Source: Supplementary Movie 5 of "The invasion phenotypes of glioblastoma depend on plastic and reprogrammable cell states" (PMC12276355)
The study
The authors use patient-derived glioblastoma cell cultures, grafted into mice and zebrafish, to ask which cell states and genes are linked to the routes by which tumour cells invade the brain. Candidate genes, including ANXA1, are knocked out or overexpressed.

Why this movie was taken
It is one of several zebrafish xenograft movies comparing unmodified, ANXA1-knockout and ANXA1-overexpressing cells. Here the human cells overexpress ANXA1. The line is unsure: the main text says U3180MG, the supplementary description says U3013MG. Cells were injected at 1 day post fertilization into pigmentless Casper embryos carrying kdrl:mCherry, which labels vasculature. Green is GFP in the tumour cells; grey is presumably the mCherry vessel signal. Single panel, embryonic brain, confocal. The methods describe 24-h time-lapse imaging, at 24 h post injection; the frame interval and scale are not given, and no clock or scale bar is visible in the first and last frames.

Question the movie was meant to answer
How are tumour cells overexpressing ANXA1 arranged in the embryonic brain, do they move, and how do they relate to the blood vessels over time?

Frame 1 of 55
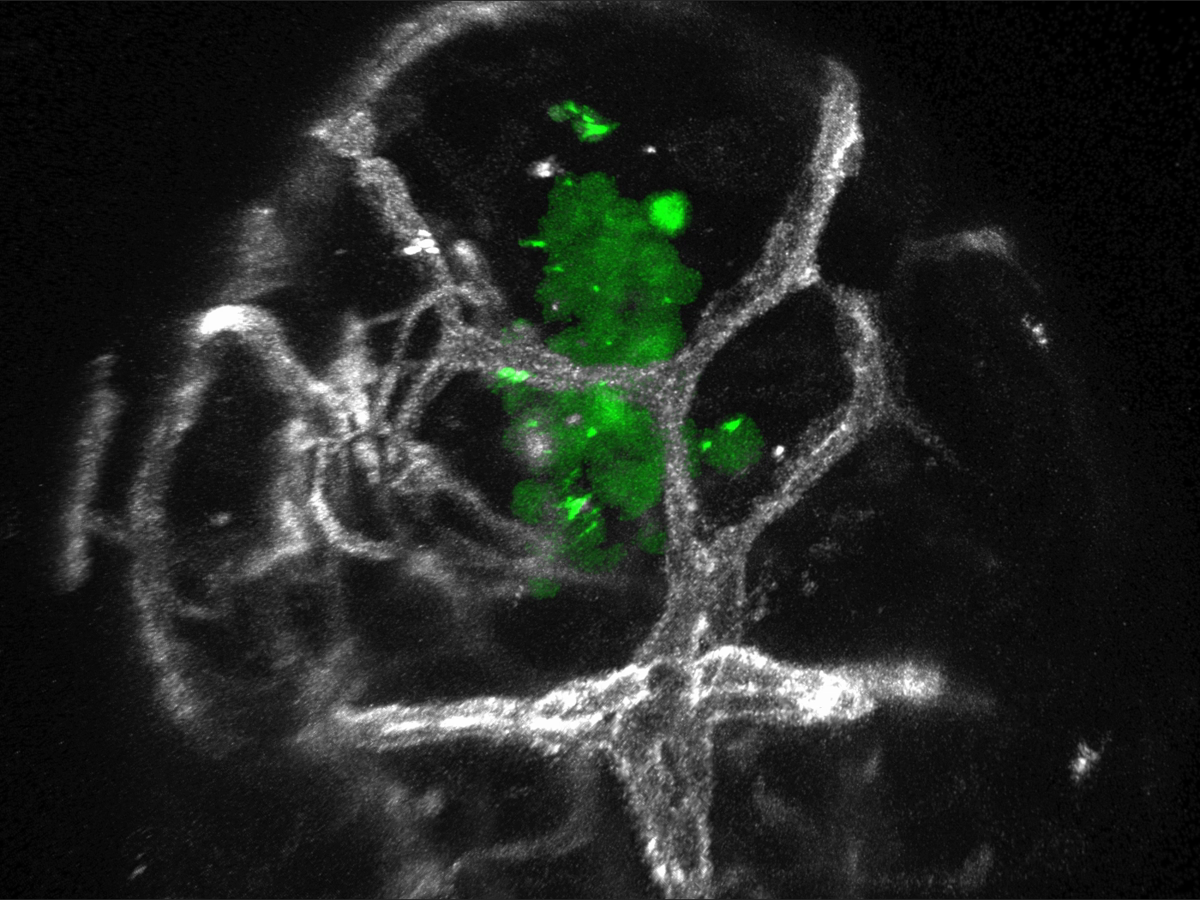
Human glioblastoma cells overexpressing ANXA1 sit as a compact graft in the brain of a zebrafish embryo about two days old, among vessels that are still being built. The kdrl:mCherry signal marks endothelium, showing wide, vein-like channels meeting near the midline and finer looping vessels to one side. These vessels normally supply the growing brain, but their outer surfaces and basement membrane can also guide invading glioma cells, as known from other models. The embryo has no mature adaptive immunity, so human cells can survive for days. ANXA1 is a calcium-dependent, membrane-binding protein tied elsewhere to actin, adhesion and migration; the movie asks whether cells with extra ANXA1 stay together, disperse or associate with vessels.

At the start, most tumour cells are packed in two lobes on either side of a crossing vessel, their knobbly outlines suggesting rounded cells pressed together. One rounded cell or small clump lies across the midline vessel, and a small, irregular GFP-positive patch lies beyond the main mass. No long, vessel-aligned cell is obvious. Tumour and vessel overlap in several places, but if this is a projection, that does not prove contact. The small, intense GFP flecks are probably fragments or dense aggregates, not whole cells. One frame cannot show movement.

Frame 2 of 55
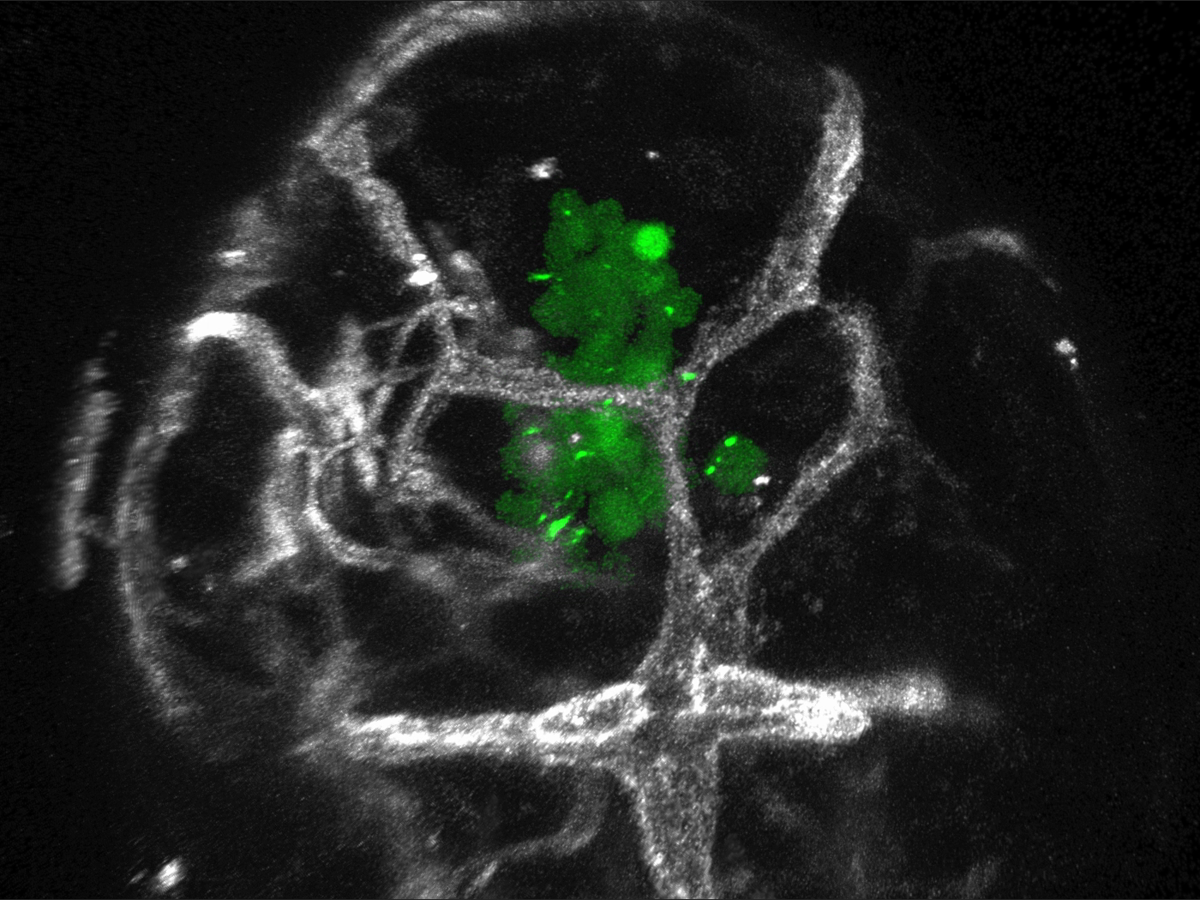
The graft stays cohesive over this interval, with small rearrangements among its cells but no invasion along the vessels. Vessels and tumour shift together, so most of the apparent displacement is the embryo drifting or growing, not migration. Against that shared shift, the intensely GFP-positive round cell at the edge of the lobe beyond the crossing vessel moves slightly inward, and that lobe's outline becomes more notched, with dark gaps between its cells. This probably reflects rounded cells jostling and changing their contacts, though a small change in sampled depth could also open such gaps.

The cell or clump across the midline vessel stays round and keeps roughly its place, with no long process along the endothelium. The detached GFP patch beyond the main mass is gone and fainter cells at the opposite fringe dim. Loss from the imaged depth or clearance of debris, perhaps by phagocytes, could explain the missing patch. The small flecks also change position, which fits mobile fragments better than fixed parts of tumour cells.

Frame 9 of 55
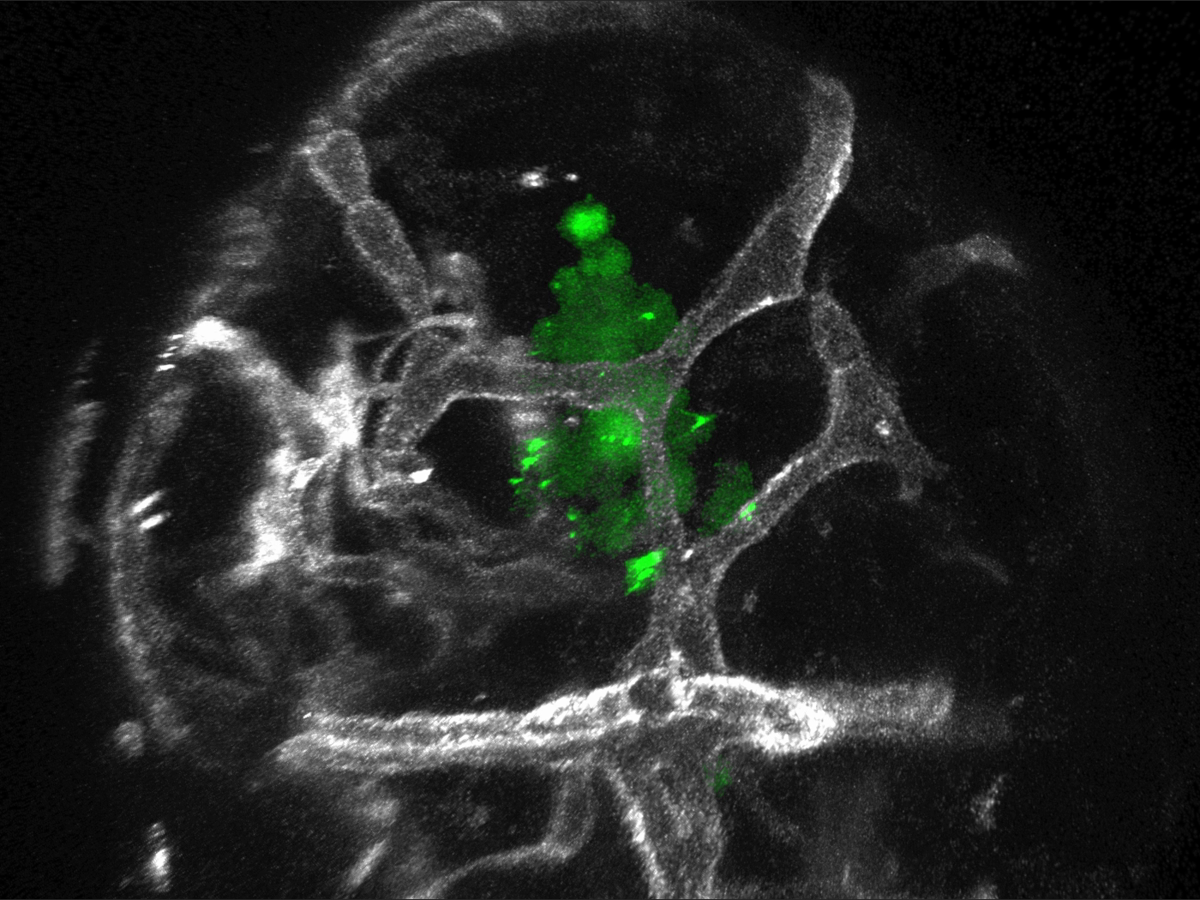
The tumour cells now rearrange around the vessels rather than staying in two fixed lobes. The lobe beyond the crossing vessel tapers into a narrow stack with the intensely GFP-positive round cell at its tip, so cells there probably shift contacts or are drawn toward the base. The lobe beside the midline vessel gains a strip of GFP-positive cells on that vessel's far side, and GFP signal also appears over the vessel junction. Cells have probably passed around the vessel, though cells rising from another depth would look similar.

The isolated cell or clump, earlier keeping its place, stays round at first, then moves toward the oblique branch vessel and lies flattened against it. This is the clearest sign of vessel association so far, perhaps through adhesion to its basement membrane.

Intense flecks gather at the tumour edge and beside vessels; phagocytes carrying tumour GFP are one possibility. Several vessels look wider with clearer margins, fitting lumen growth or a changed imaging depth.

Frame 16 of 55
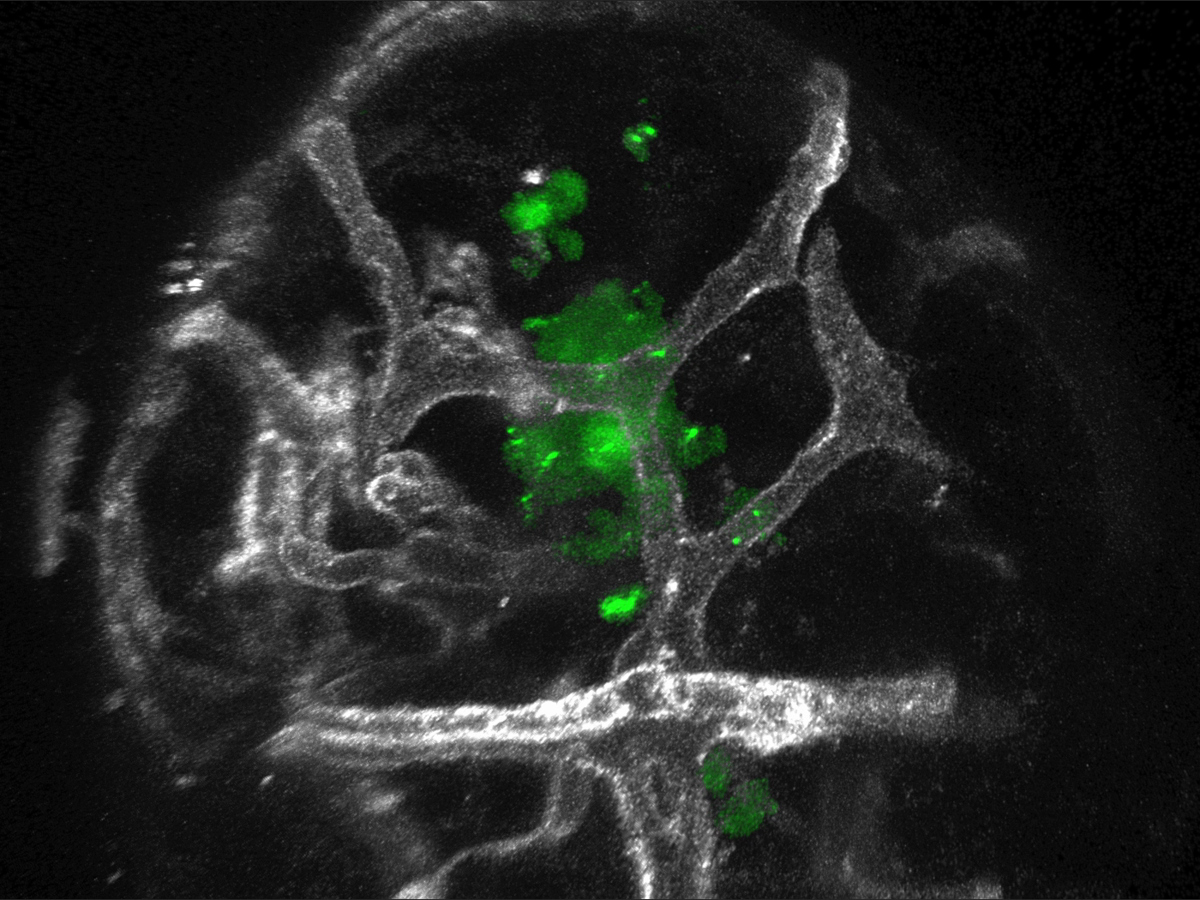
The lobe beyond the crossing vessel now loosens at its tip into separate rounded cells, and none of them crawls along a vessel. The narrow stack first parts into a tight trio led by the intensely GFP-positive cell. The trio is missing for one step, a single cell shows in the next, then three cells return in nearly the same arrangement, the brightest less than one cell diameter from where it had been. Cells that come back almost in place have probably slipped out of the imaged depth and back, rather than drifting away in fluid, and GFP on the oblique branch dips at the same step. The trio now lies just clear of the lobe, which fits weakening cell–cell adhesion. A granular body carrying both signals appears beside it, perhaps a phagocyte or a dying fragment.

The cell on the oblique branch loses its clear outline and becomes scattered flecks within fainter GFP, but it stays at the same place and now overlies the vessel. Its vessel association therefore lasts, although the dimming could mean decline or a depth change. Beyond the transverse vessel, a faint patch grows into a small cluster beside the midline vessel, either newly arrived cells or cells coming into depth. The core still surrounds the vessel junction.

One lateral vein loses its constrictions and becomes a smoother tube, consistent with lumen remodelling.

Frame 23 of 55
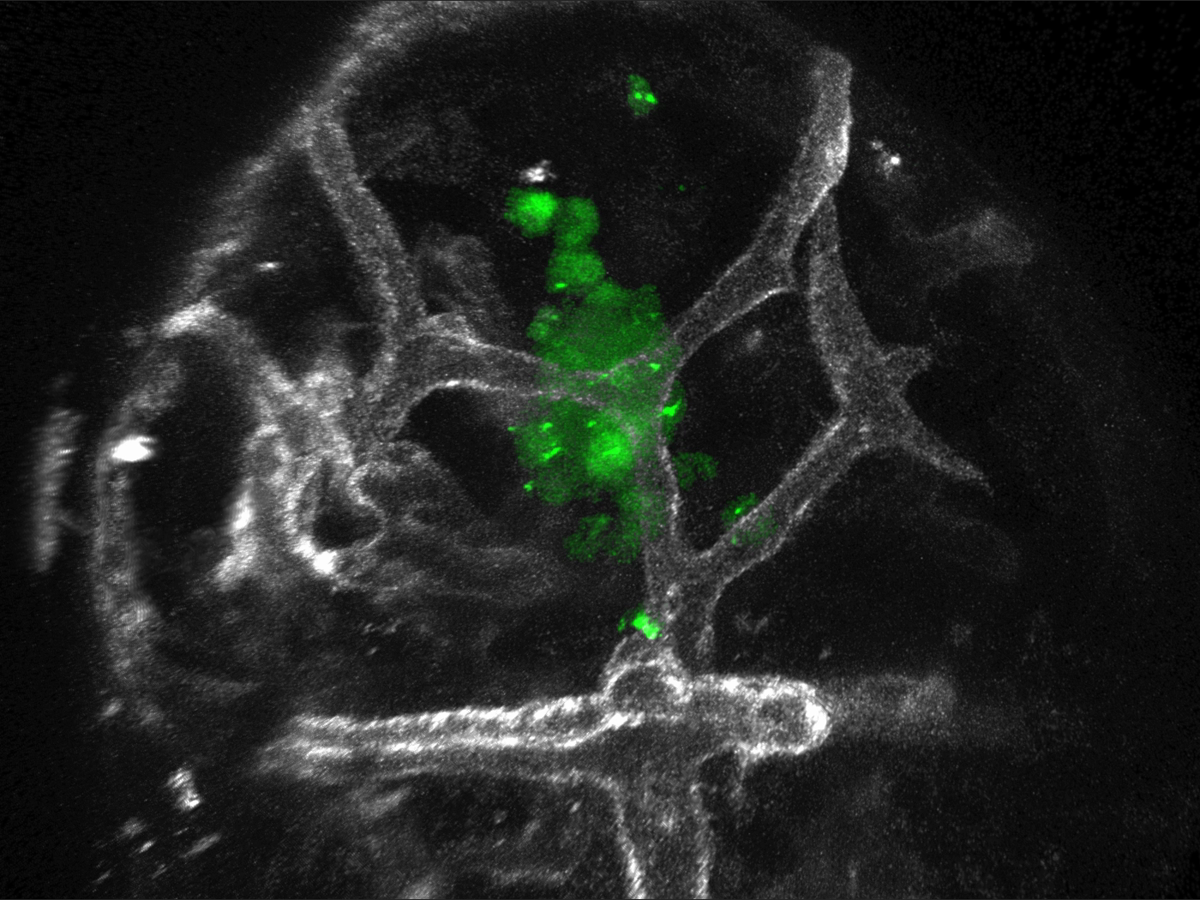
The detached cells now line up in a short file that leads back to the graft. They stay round and reposition gradually, the nearest one settling against the lobe beyond the crossing vessel, so the separation from the graft is not final. Cell–cell adhesion pulling them together would fit, but so would passive settling or remaining tethers. The granular, dual-signal body stays close to the file for several steps. None of these cells stretches along endothelium, and the core still surrounds the vessel junction. The cell on the oblique branch also holds its place, as an oval GFP-positive patch with a few brighter flecks over the vessel, the longest vessel contact so far if the overlap is real.

The intensely GFP-positive body below the core travels to the midline vessel, lengthening, turning ragged, then shrinking near the transverse vessel. Such shape changes fit a phagocyte carrying tumour debris, though a motile tumour cell or moving fragments remain possible.

The small cluster beyond the transverse vessel fades and disappears; a fine vessel there is also lost, so depth change is as likely as cell death. On the lateral vein across from the earlier one, a new pointed bud emerges beside an existing side projection, possibly an endothelial sprout.

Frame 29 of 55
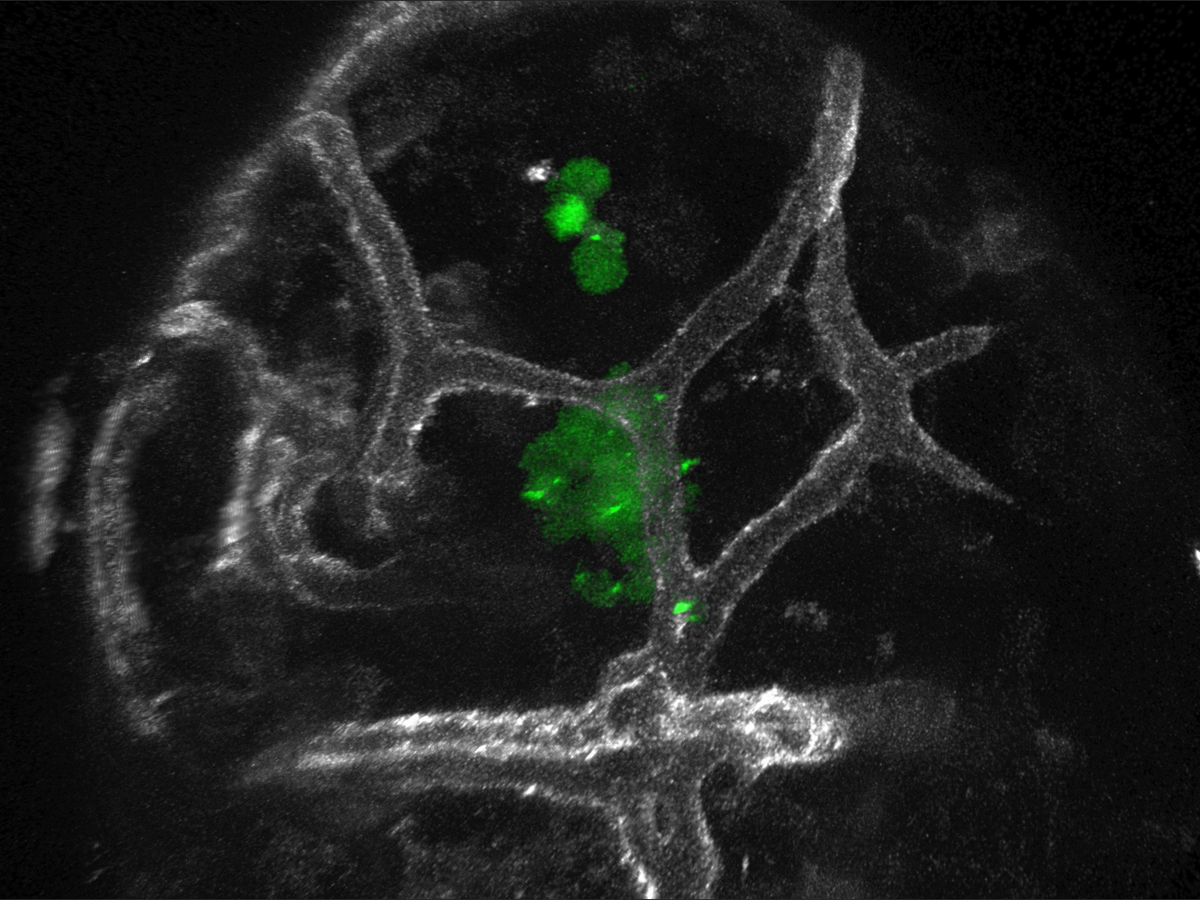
The graft loses nearly all visible GFP of its lobe beyond the crossing vessel, while the core in the vessel angle stays together and becomes more compact. Part of the loss may not be biological: halfway through the interval the deeper vessels beside the graft dim abruptly together while those nearer the core barely change, so the imaged depth probably shifted. The lobe keeps shrinking after that step, so dispersal, death or further sinking probably adds to the loss.

The file of detached cells breaks, leaving two rounded cells that stay put. A larger round cell with a granular, dual-signal body against it appears beside them, is missing for one step, then a similar cell and companion lie nearer the graft and soon touch the pair. This is probably one cell moving in and out of depth with an attached phagocyte or fragment, more than a series of separate cells being carried past. Release from the lobe is possible but not tracked.

The oval patch on the oblique branch drops out for one step, returns for two, then is lost, ending its long vessel association through death, departure or depth change. Other flecks lie along the midline vessel, but no tumour cell stretches along endothelium.

The lateral vein's new side bud lengthens steadily into a finger-like branch, strengthening the case for an endothelial sprout, though a vessel entering the imaged depth remains possible.

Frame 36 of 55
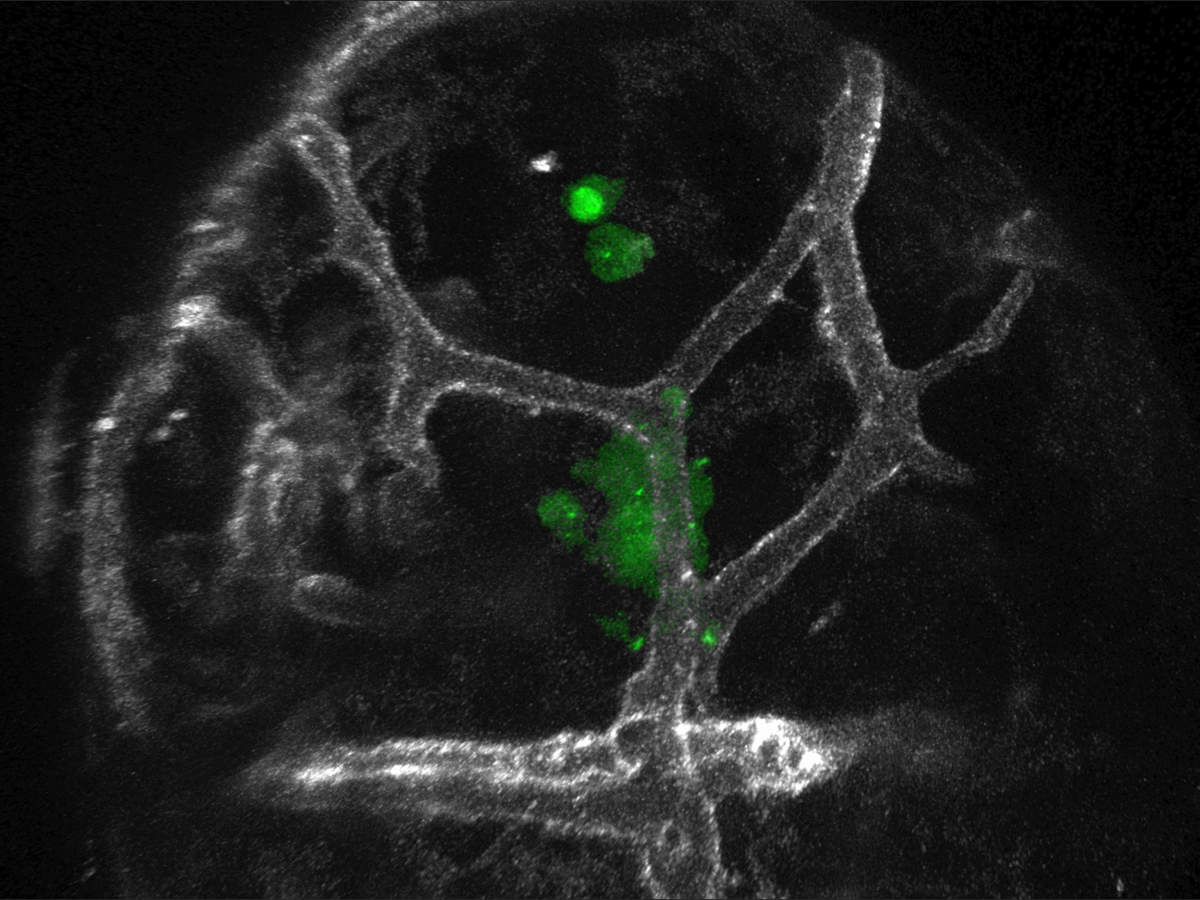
The core is loosening into smaller groups while still holding to the vessel angle. After a spell as one rounded mass, it divides into two bulging lobes and a round cell or small clump bordered by a dark gap. That outlier then stays close to the core without drifting off or extending a process, so loss of cell–cell contact is more likely than invasive crawling. The GFP-positive strip across the midline vessel broadens late, with a small patch at the junction. Cells may be shifting around the vessel, but this signal has come and gone before, so changing depth remains possible.

The three rounded cells in the vessel-poor space persist, with only small changes in spacing. If they lie in ventricular fluid, they are probably now loosely anchored rather than carried freely.

The lateral vein's finger-like branch lengthens, briefly swells at its tip, then thins and bends toward faint peripheral mCherry signal. This fits a sprout seeking a connection, though fusion is not shown. The neighbouring pointed projection shortens, perhaps by retraction.

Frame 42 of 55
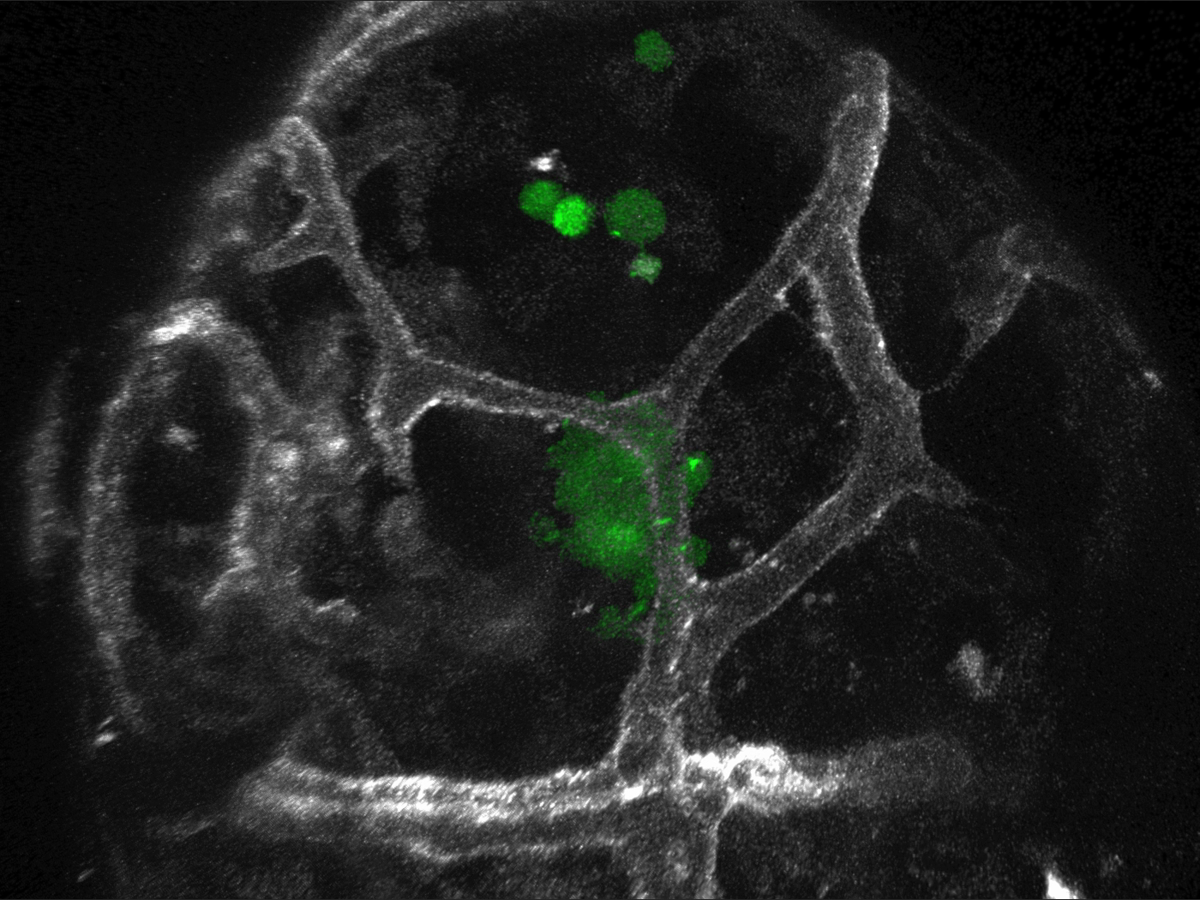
The core stops breaking up: its two lobes merge into one ragged mass in the vessel angle. The outlying cell or clump becomes irregular, meets the core edge, then shrinks to a small remnant, through re-adhesion, death or a depth change. The loosening I described was therefore not lasting. The strip across the midline vessel, by contrast, dwindles to two small patches, while GFP signal briefly appears on the oblique branch for one step. No cell shows sustained vessel-guided crawling.

In the vessel-poor space, another round cell appears abruptly and stays near the brain margin. The trio pivots into a row, and the largest cell then pulls away from the pair, still accompanied by the granular, dual-signal body, which shifts around its surface and briefly stands clear of it. Such a lasting partner fits a phagocyte or a blebbing fragment of the cell itself. Similar ragged, mobile mCherry-channel bodies outside vessels are probably phagocytes, though autofluorescence is possible.

The lateral vein's branch reaches the peripheral mCherry signal, then thins at its base to a thread while its far end widens. This now looks more like pruning, with endothelial cells moving outward, than a stable new connection; in zebrafish midbrain, pruning begins with gradual thinning and mainly involves endothelial migration (PMC3419171).

